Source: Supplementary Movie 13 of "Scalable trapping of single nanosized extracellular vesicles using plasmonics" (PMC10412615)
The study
The authors build a chip with a gold film carrying rings of nanoholes around an empty central region. An a.c. electric field across the fluid channel drives electro-osmotic flow over the film. A plasmonic cavity (double nanohole) at the centre can be lit with a 973 nm laser. They test how single vesicles and plastic beads in water respond.

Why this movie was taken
It is a control on long laser exposure of one particle at a plasmonic cavity. It is a single-panel fluorescence view, in grey; bright means fluorescent label. The material used elsewhere is FITC-labelled extracellular vesicles or fluorescent polystyrene beads; which one is filmed here is not stated. No cells are filmed. Printed labels give the state of the a.c. field (white) and laser (red). The paper mentions a 25 min observation; playback speed, any cuts, frame interval and scale are not given.

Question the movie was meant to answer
Where does a fluorescent particle go under each a.c. and laser setting, and does its brightness change over time?

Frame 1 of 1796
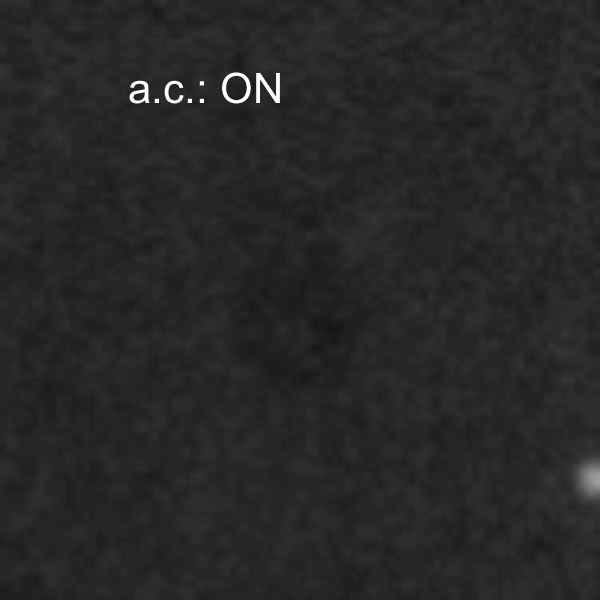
A single fluorescent particle, either a FITC-labelled extracellular vesicle or a polystyrene bead (the frame cannot say which), is suspended in water above a gold film. If it is a vesicle, it is a membrane-bound packet shed by a cell, too small to resolve, so its spot reports position and amount of active dye, not shape. Such a particle normally wanders by Brownian motion. Here the a.c. field acts on ions near the patterned gold and drives electro-osmotic flow; in this design, the flow from the nanohole rings probably converges on the empty central region and carries the particle there. The double nanohole can then concentrate 973 nm light and pull on a particle within its very short reach. The experiment asks whether the particle is delivered, whether light holds it without the flow, and whether long exposure dims it through bleaching, dye loss or damage.

At this moment the a.c. field is on and no laser label is shown. The one visible particle lies at the margin of the field, partly cut off, while the central region holds no fluorescent particle; a slightly darker patch there may mark the cavity. The trap therefore appears unloaded. One frame cannot show whether the particle is already moving inward, but its brightness gives a rough starting reference.

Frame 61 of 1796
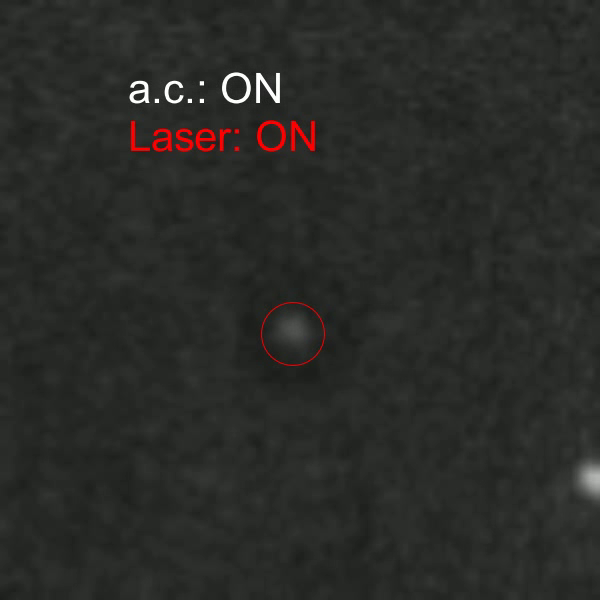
The a.c.-driven flow has loaded the trap. A second, dimmer particle appears faintly beside the central region, moves inward and reaches the centre while only the field is on; the laser comes on afterwards. Electro-osmotic flow converging from the nanohole rings is therefore the likely carrier, since the cavity's optical pull was not yet available and would reach only a very short distance. The particle brightens as it approaches, probably because it sinks into focus near the gold rather than because its dye changes.

With both controls on, it stays within the circled, presumably laser-lit site, but flow alone may still be holding it, so optical trapping is untested.

The earlier note's candidate for delivery was the wrong particle: the brighter one at the margin has not moved despite the field, so it is probably stuck to the film. It can serve as a rough brightness reference outside the marked site.

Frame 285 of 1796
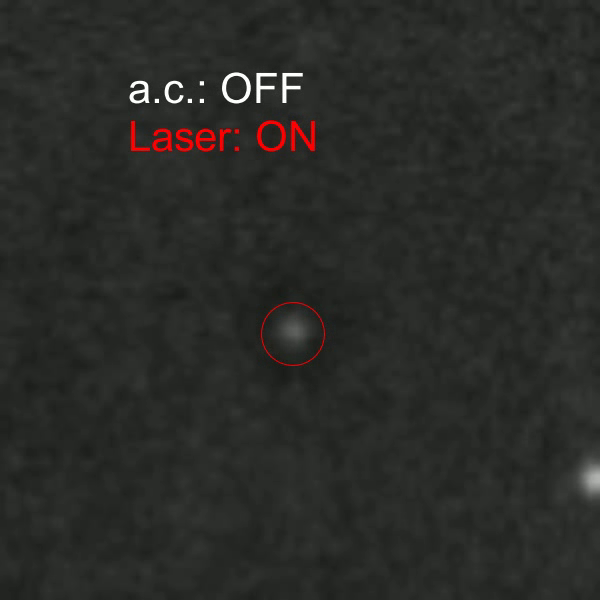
The particle now stays at the cavity without the flow that brought it there, and it is held more tightly. While the a.c. field and laser act together, its spot is broad and jittery. It then narrows by about 15% and its jitter roughly halves along one direction, while its total fluorescence is unchanged. The stuck particle's spot keeps its width, so a change of focus is unlikely. The tightening slightly precedes the a.c. label going off, which may simply lag the switch; probably the flow had been agitating or lifting the particle. A particle glued to the gold from the start would not be expected to respond this way.

Electro-osmotic flow should stop almost at once, and Brownian motion would carry a free particle this small away; in a companion movie, vesicles at unlit sites disperse when the field goes off while the one at the laser-lit site stays. The optical gradient force at the double nanohole is the likely replacement hold. Adhesion after the flow stopped is not excluded until the laser goes off.

The held particle's brightness wavers with no steady decline, so there is no sign of bleaching or dye loss so far, although elapsed real time is unknown.

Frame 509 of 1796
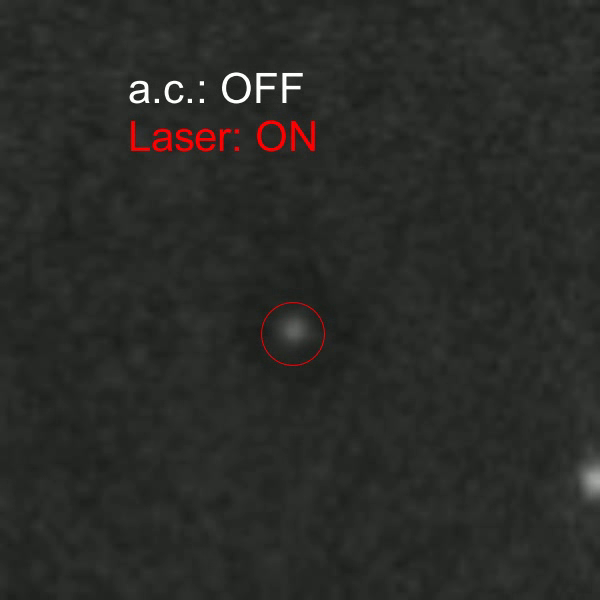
The particle stays held at the cavity with only the laser on, and nothing measurable happens to it. It remains inside the marked site in every view and shows no outward wandering, so the hold is not a brief pause in Brownian motion. Adhesion to the gold still fits equally well.

Its fluorescence varies no more than between neighbouring views, and the stationary particle at the margin is similarly steady. Dye loss, bleaching or rupture large enough to dim the particle clearly is therefore not seen so far. FITC-type dyes absorb 973 nm light very poorly, so any bleaching would more likely come from the fluorescence excitation light and should affect both particles. Subtle heat damage could leave the brightness unchanged.

No new particle reaches the site, as expected without inward flow, although few may be available.

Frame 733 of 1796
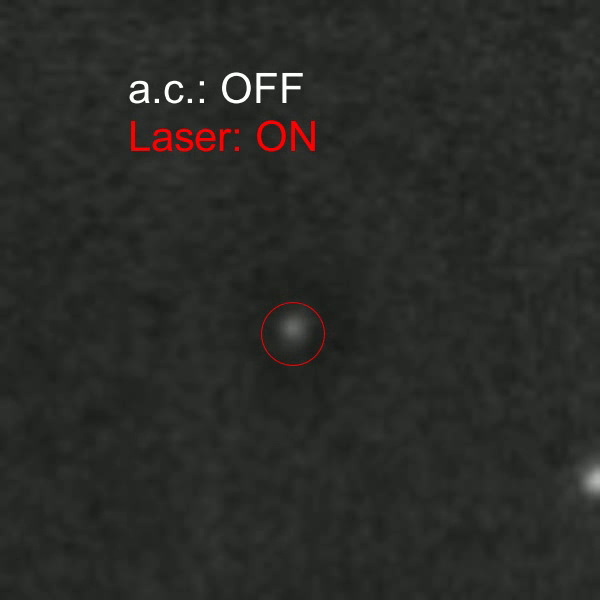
The particle is still held at the cavity with the laser on and the a.c. field off, and no change has occurred that exceeds the flicker between neighbouring views. It stays inside the marked site throughout, and any shift within it is too small to separate from noise. The longer stay makes a chance pause in diffusion even less likely, but it does not distinguish an optical hold from adhesion to the gold.

Its fluorescence shows no downward trend, and neither does that of the stuck particle at the margin. Continued exposure has therefore caused no clear loss of active dye from the held particle. If it is a vesicle, this argues against a rupture that released most of its label, though a small leak or protein damage could go unseen. No other particle enters the site.

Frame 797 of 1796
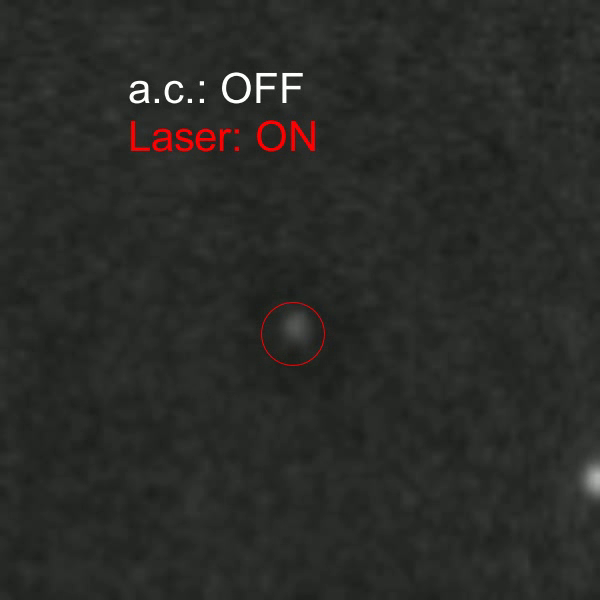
The particle remains held at the cavity with only the laser on, and the system has not visibly changed. It shifts slightly back and forth within the marked site but never drifts outward. That is what confined Brownian motion in a shallow optical well would look like, but camera noise or slight stage movement could shift so faint a spot just as much, so adhesion to the gold is still not excluded.

The held particle looks a little dimmer now than at the start of this interval, while the stuck particle at the margin looks about the same. The difference is no larger than the flicker between neighbouring views, so it does not establish bleaching or loss of dye. A dimming confined to the held particle would matter if it persisted, since it could mean local heating, leakage or a change in height at the cavity.

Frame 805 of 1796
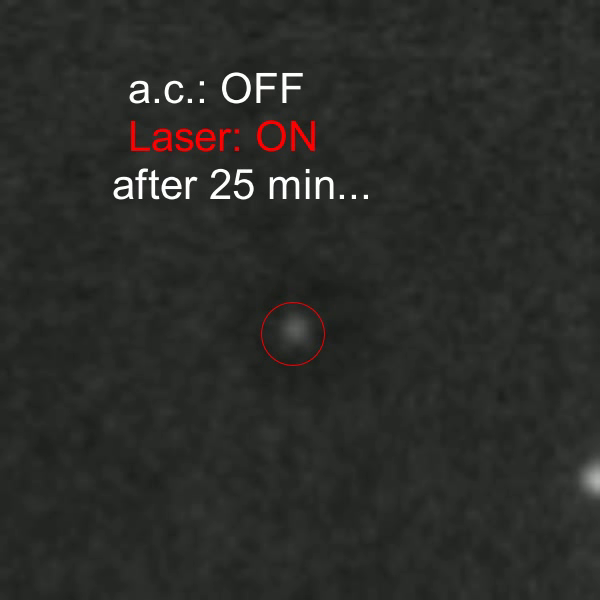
The cavity still holds a particle after a labelled 25 min with the laser on and the a.c. field off. A free particle of about 100 nm would diffuse on the order of a hundred micrometres in that time, so something must be confining it: the optical gradient force, or adhesion to the gold. The wait itself was cut out, so its identity is inferred. The same position and similar brightness make it very probably the original, since no inward flow was available to deliver a replacement.

Its fluorescence after the gap matches that before it within flicker, so the slight dimming noted earlier did not persist. If this is a vesicle, long laser exposure has not caused it to lose most of its active dye, which argues against gross rupture but not subtle heat damage. The stuck particle at the margin is also similarly bright. Resistance to bleaching remains unclear, because the fluorescence excitation may have been off during the wait.

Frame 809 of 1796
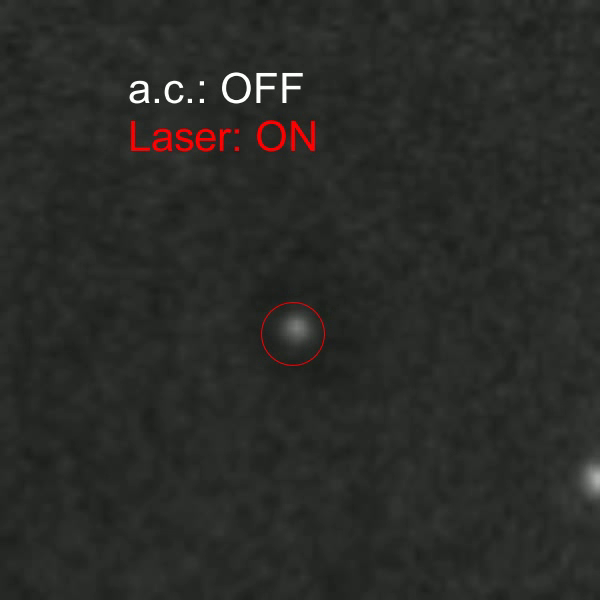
The cavity still holds its particle with the laser on and the a.c. field off, and the particle has not lost fluorescence. The "after 25 min" caption has now gone. It first appeared over a wholly black image that separates the earlier footage from the later, so the wait lies before the captioned view and this interval follows it without a break.

A particle occupies the same place in the marked site as before the wait, as expected if the optical pull or adhesion to the gold has confined it throughout. Its spot is brighter and more compact for a single view, while the stuck particle at the margin is about the same. Dye cannot easily be regained, so a small change in height, or ordinary flicker, is the likelier cause. If this is a vesicle, there is still no sign that it has lost most of its label. Only switching the laser off can tell trapping from sticking.

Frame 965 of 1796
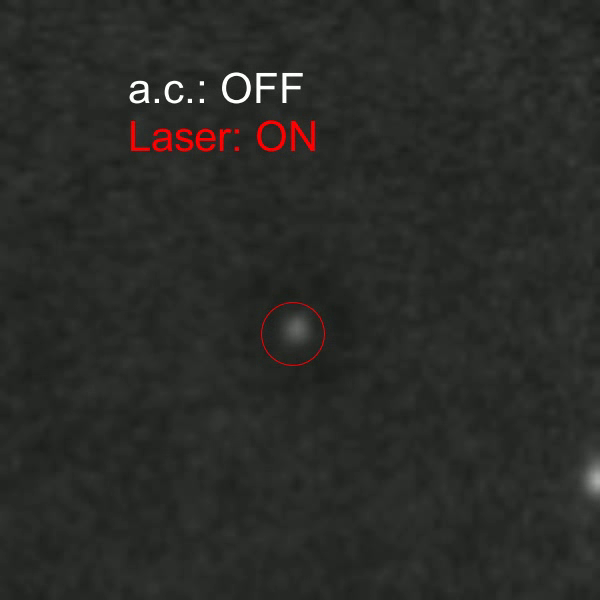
The particle remains held at the cavity under the laser alone, with no visible change in its state after the long wait. It stays at the same place within the marked site in every view, so the confinement that survived the cut is still working. An optical pull and adhesion to the gold both still predict this.

The slightly brighter, more compact spot at the start of this interval does not persist: the particle is a little dimmer by the next view and then level, with no progressive decline. That pattern fits flicker or a small change in height better than bleaching or a leaking membrane, which would usually continue downward. The stuck particle at the margin stays similarly bright. If the held particle is a vesicle, it is therefore still keeping most of its active dye, although dye bound to the membrane or proteins could remain even if some soluble contents had escaped.

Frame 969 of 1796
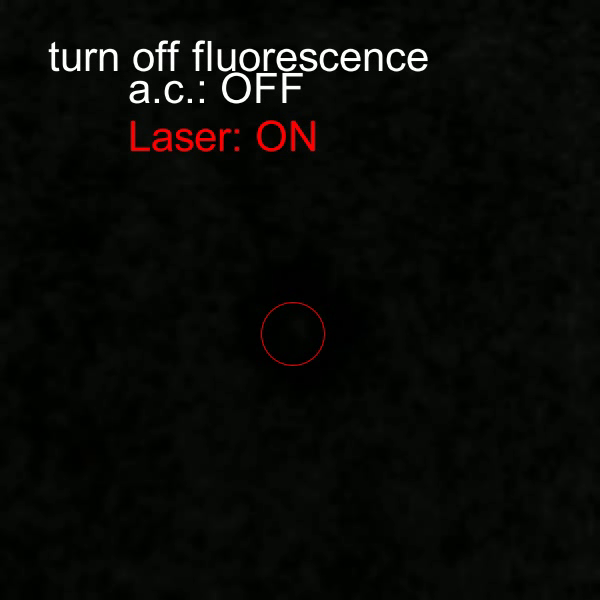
The particles have gone dark because the light that excites their dye has been switched off, as the caption says, not because anything has happened to the dye. The held particle, the stuck particle at the margin and the diffuse background all fade together within a few frames. Bleaching, rupture or escape from the cavity would not remove all three at once. Dyes of this kind emit for only nanoseconds after absorbing light, so fluorescence ends as soon as excitation does.

The 973 nm laser is still labelled on, yet no clear spot remains at the cavity. The spot followed there was therefore essentially excited fluorescence from the particle, not scattered laser light or glow from the gold, and the laser itself excites the dye little if at all.

The particle is probably still held, since the a.c. and laser states are unchanged, but its position cannot be seen in the dark.

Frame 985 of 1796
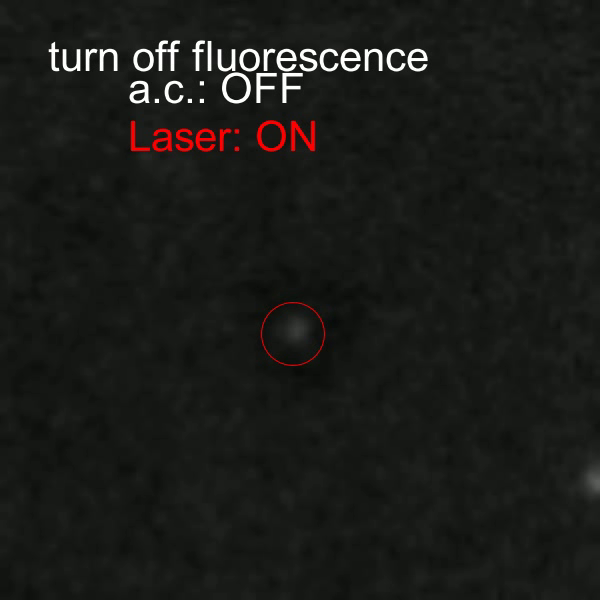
The cavity has kept its particle through the dark period. Both particles and the diffuse background stay dark, then reappear together within a few frames, so the excitation light has evidently come back on even though the caption still reads "turn off fluorescence". The shared return confirms that the dyes were unexcited rather than destroyed; bleached or lost dye would not recover like this.

The particle reappears at the same place in the marked site, with the 973 nm laser on and no a.c. flow to bring a replacement, so it is very probably the same one. Whatever confines it does not need the excitation light, which fits either the laser's optical pull or adhesion to the gold. This weakens any idea that the fluorescence lamp was helping to hold it, though the dark gap looks short and its real duration is unknown.

Its brightness cannot yet be compared closely with earlier, because excitation may still be rising.

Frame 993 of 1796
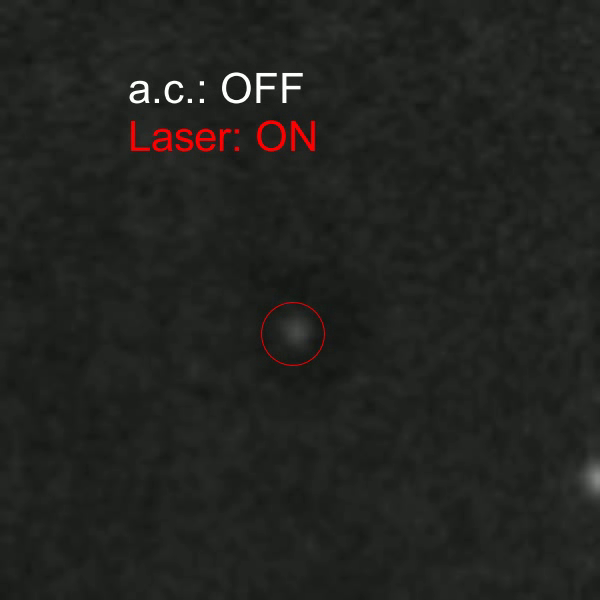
The held particle is fluorescing again at the cavity, still under the laser alone, so the dark period caused neither its escape nor any obvious loss of dye. The held particle, the stuck particle at the margin and the diffuse background all brighten together to their levels before the dark period, and at that moment the held particle is as bright as it was then. This is the fair comparison, and it shows no large loss of dye.

All three then dim a little together at the end of the interval. That shared fall points to the excitation light being reduced again; bleaching at the cavity or a leaking vesicle membrane would dim the held particle without dimming the stuck one. The "turn off fluorescence" caption has gone, but captions in this movie do not follow the light exactly.

The particle keeps its place in the marked site throughout, with no inward flow to recapture it had it wandered off. Confinement therefore persisted across the interruption in excitation, as either an optical pull or adhesion to the gold would predict.

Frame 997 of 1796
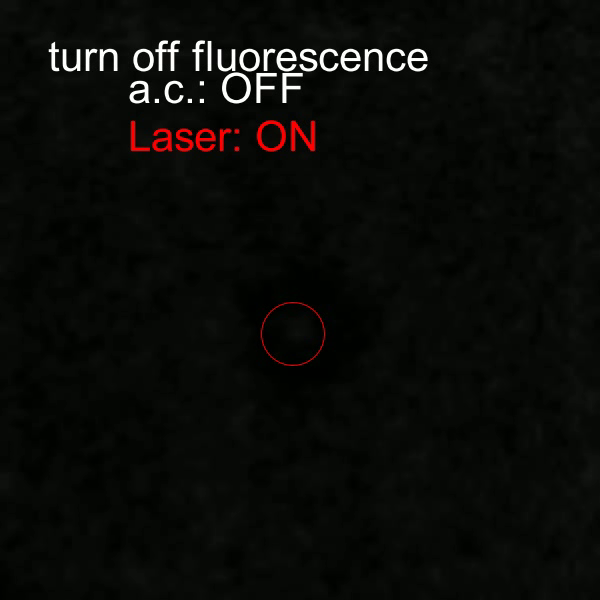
The particles have gone dark a second time because their dyes have again lost their excitation light, as the returned "turn off fluorescence" caption says. The shared dimming already under way is completed here: the held particle, the brighter stuck particle at the margin and the diffuse background all vanish together within about four frames, too fast and too widely shared for bleaching, membrane rupture or escape from the cavity.

With the 973 nm laser still labelled on, no spot clearly above the noise remains in the marked site, which again suggests that the laser barely excites the dye.

The a.c. field stays off, so the forces on the particle should be the same as before and it is probably still held, unseen. Its reappearance at the same place would support this but, with the laser still on, could not separate optical trapping from adhesion to the gold.

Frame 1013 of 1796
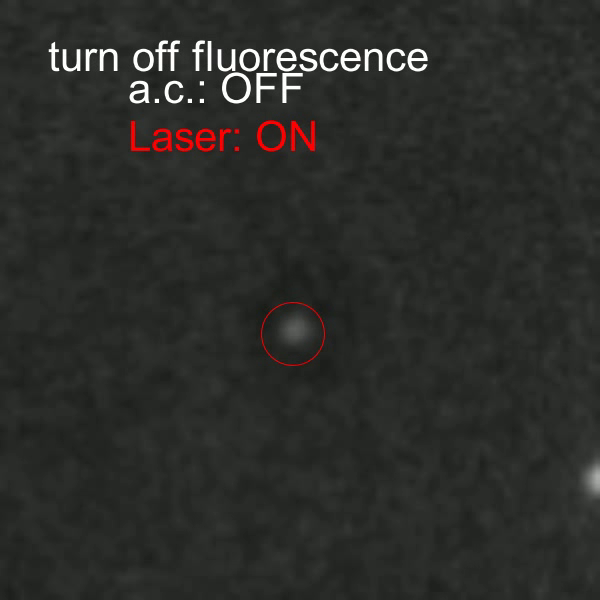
The cavity has kept its particle through a second dark period. The held particle, the stuck particle at the margin and the diffuse background stay dark together, then all fluoresce again within a few frames, so their dyes had only lost excitation, which has now returned although the caption still says it is off.

The held particle reappears at the same place in the marked site, with the 973 nm laser on and no a.c. flow to deliver a replacement, so it is very probably the same one. This repeats the first dark test: confinement does not depend on the excitation light, and the last note's guess that the particle was still there is supported. Optical trapping and adhesion to the gold remain equally possible.

While dark, the site showed no lasting glow despite the laser, confirming that the infrared light excites the dye negligibly. The held particle is again clearly dimmer than the stuck one, as before, with no sign of a large loss of dye.

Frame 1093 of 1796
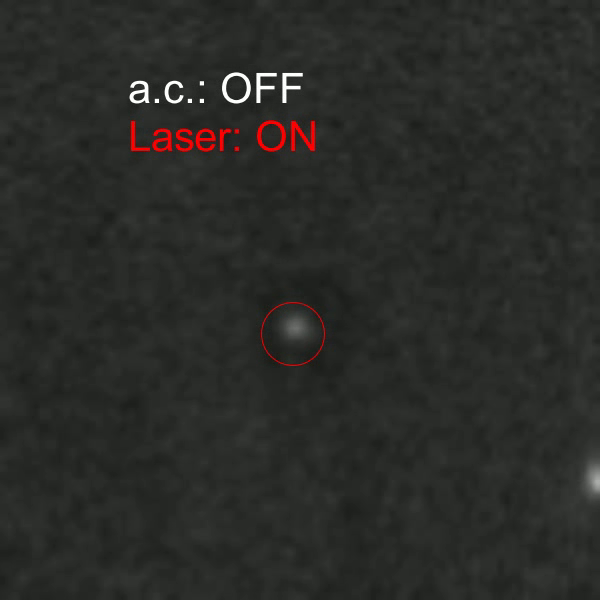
The particle remains held at the cavity under the laser alone, and the system has not visibly changed since fluorescence returned. The excitation now appears steady: the "turn off fluorescence" caption is gone, and the held particle, the stuck particle at the margin and the background keep roughly constant brightness. This allows the comparison that changing illumination prevented earlier. The held particle varies only within flicker and shows no downward trend, so neither the long laser exposure nor the two dark periods has been followed by a clear continuing loss of active dye. If it is a vesicle, a slow leak of most of its label is unlikely, though subtle damage is not excluded.

The held particle's centre wavers by less than its own spot width, with no outward drift. That could be Brownian jitter in an optical well, but noise on so faint a spot could produce it too. Optical trapping and adhesion still cannot be separated while the laser stays on.

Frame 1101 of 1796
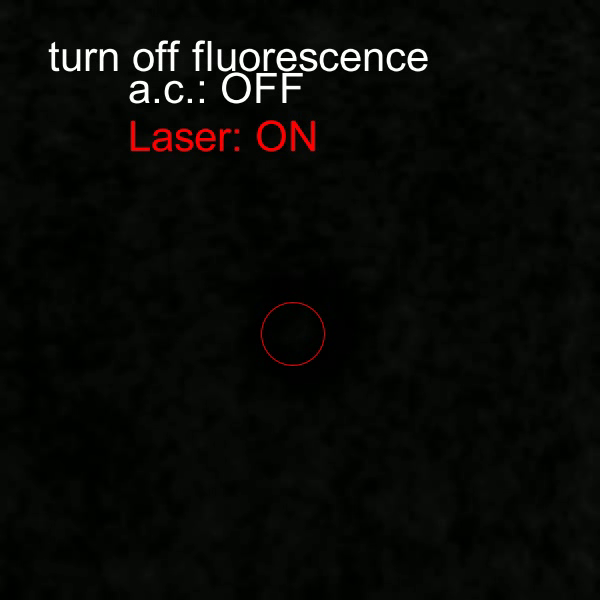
The particles have gone dark a third time because excitation of their dyes has again been switched off. The held particle, the stuck particle at the margin and the diffuse background first dim together, then all vanish within about two frames, before the "turn off fluorescence" caption returns. Bleaching, rupture or escape at the cavity could not dim the stuck particle and background in step. The same staged, shared fall preceded the second dark period.

The held particle is still inside the marked site when last seen, displaced by less than its own spot width, with no sign of leaving. With the 973 nm laser labelled on and the a.c. field off, its confinement should be unchanged, so it is probably still there, unseen. Darkness alone cannot show this, and its return under continued laser light would again not separate trapping from adhesion.

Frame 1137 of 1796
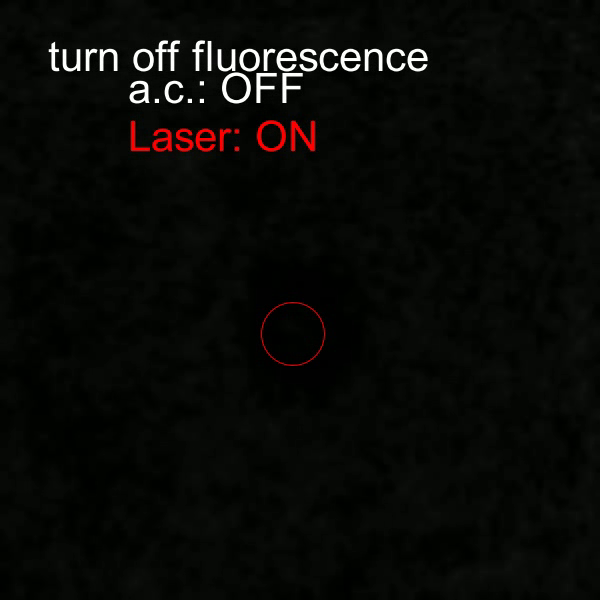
The particles stay dark because their dyes are still without excitation, and nothing in the system visibly changes. This dark stretch already spans more than twice as many frames as either earlier one, though the real time is unknown. With the 973 nm laser labelled on throughout, no spot emerges at the cavity. The marked site is, if anything, slightly darker than its surroundings, so the infrared light still produces no detectable emission from the dye or glow from the gold.

Because the a.c. field is off and the laser label is unchanged, the particle is probably still held by the optical pull or by adhesion, but its position and dye content cannot be read now. A longer dark wait makes the next reappearance a somewhat stronger test that confinement needs no excitation light. It also spares the dye from bleaching by that light, so unchanged brightness afterwards would say little about resistance to bleaching.

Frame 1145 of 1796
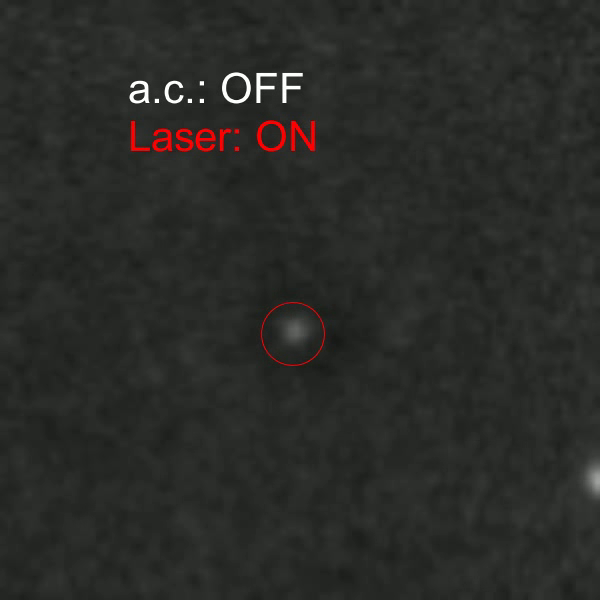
The cavity has kept its particle through the third and longest dark period. The held particle, the stuck particle at the margin and the diffuse background are all dark, then reappear together within about three frames and brighten a little more, as expected when excitation light returns to dyes that were never destroyed. The "turn off fluorescence" caption again lags behind this return before it disappears.

The held particle reappears within its own spot width of where it was last seen, with the 973 nm laser on and no a.c. flow to bring a replacement, so it is very probably the same one. As the last note anticipated, this strengthens the case that confinement does not need the excitation light, but it still fits either an optical pull or adhesion to the gold.

The held particle remains dimmer than the stuck one, as before, so no large dye loss is apparent. A finer comparison must wait for the illumination to level off.

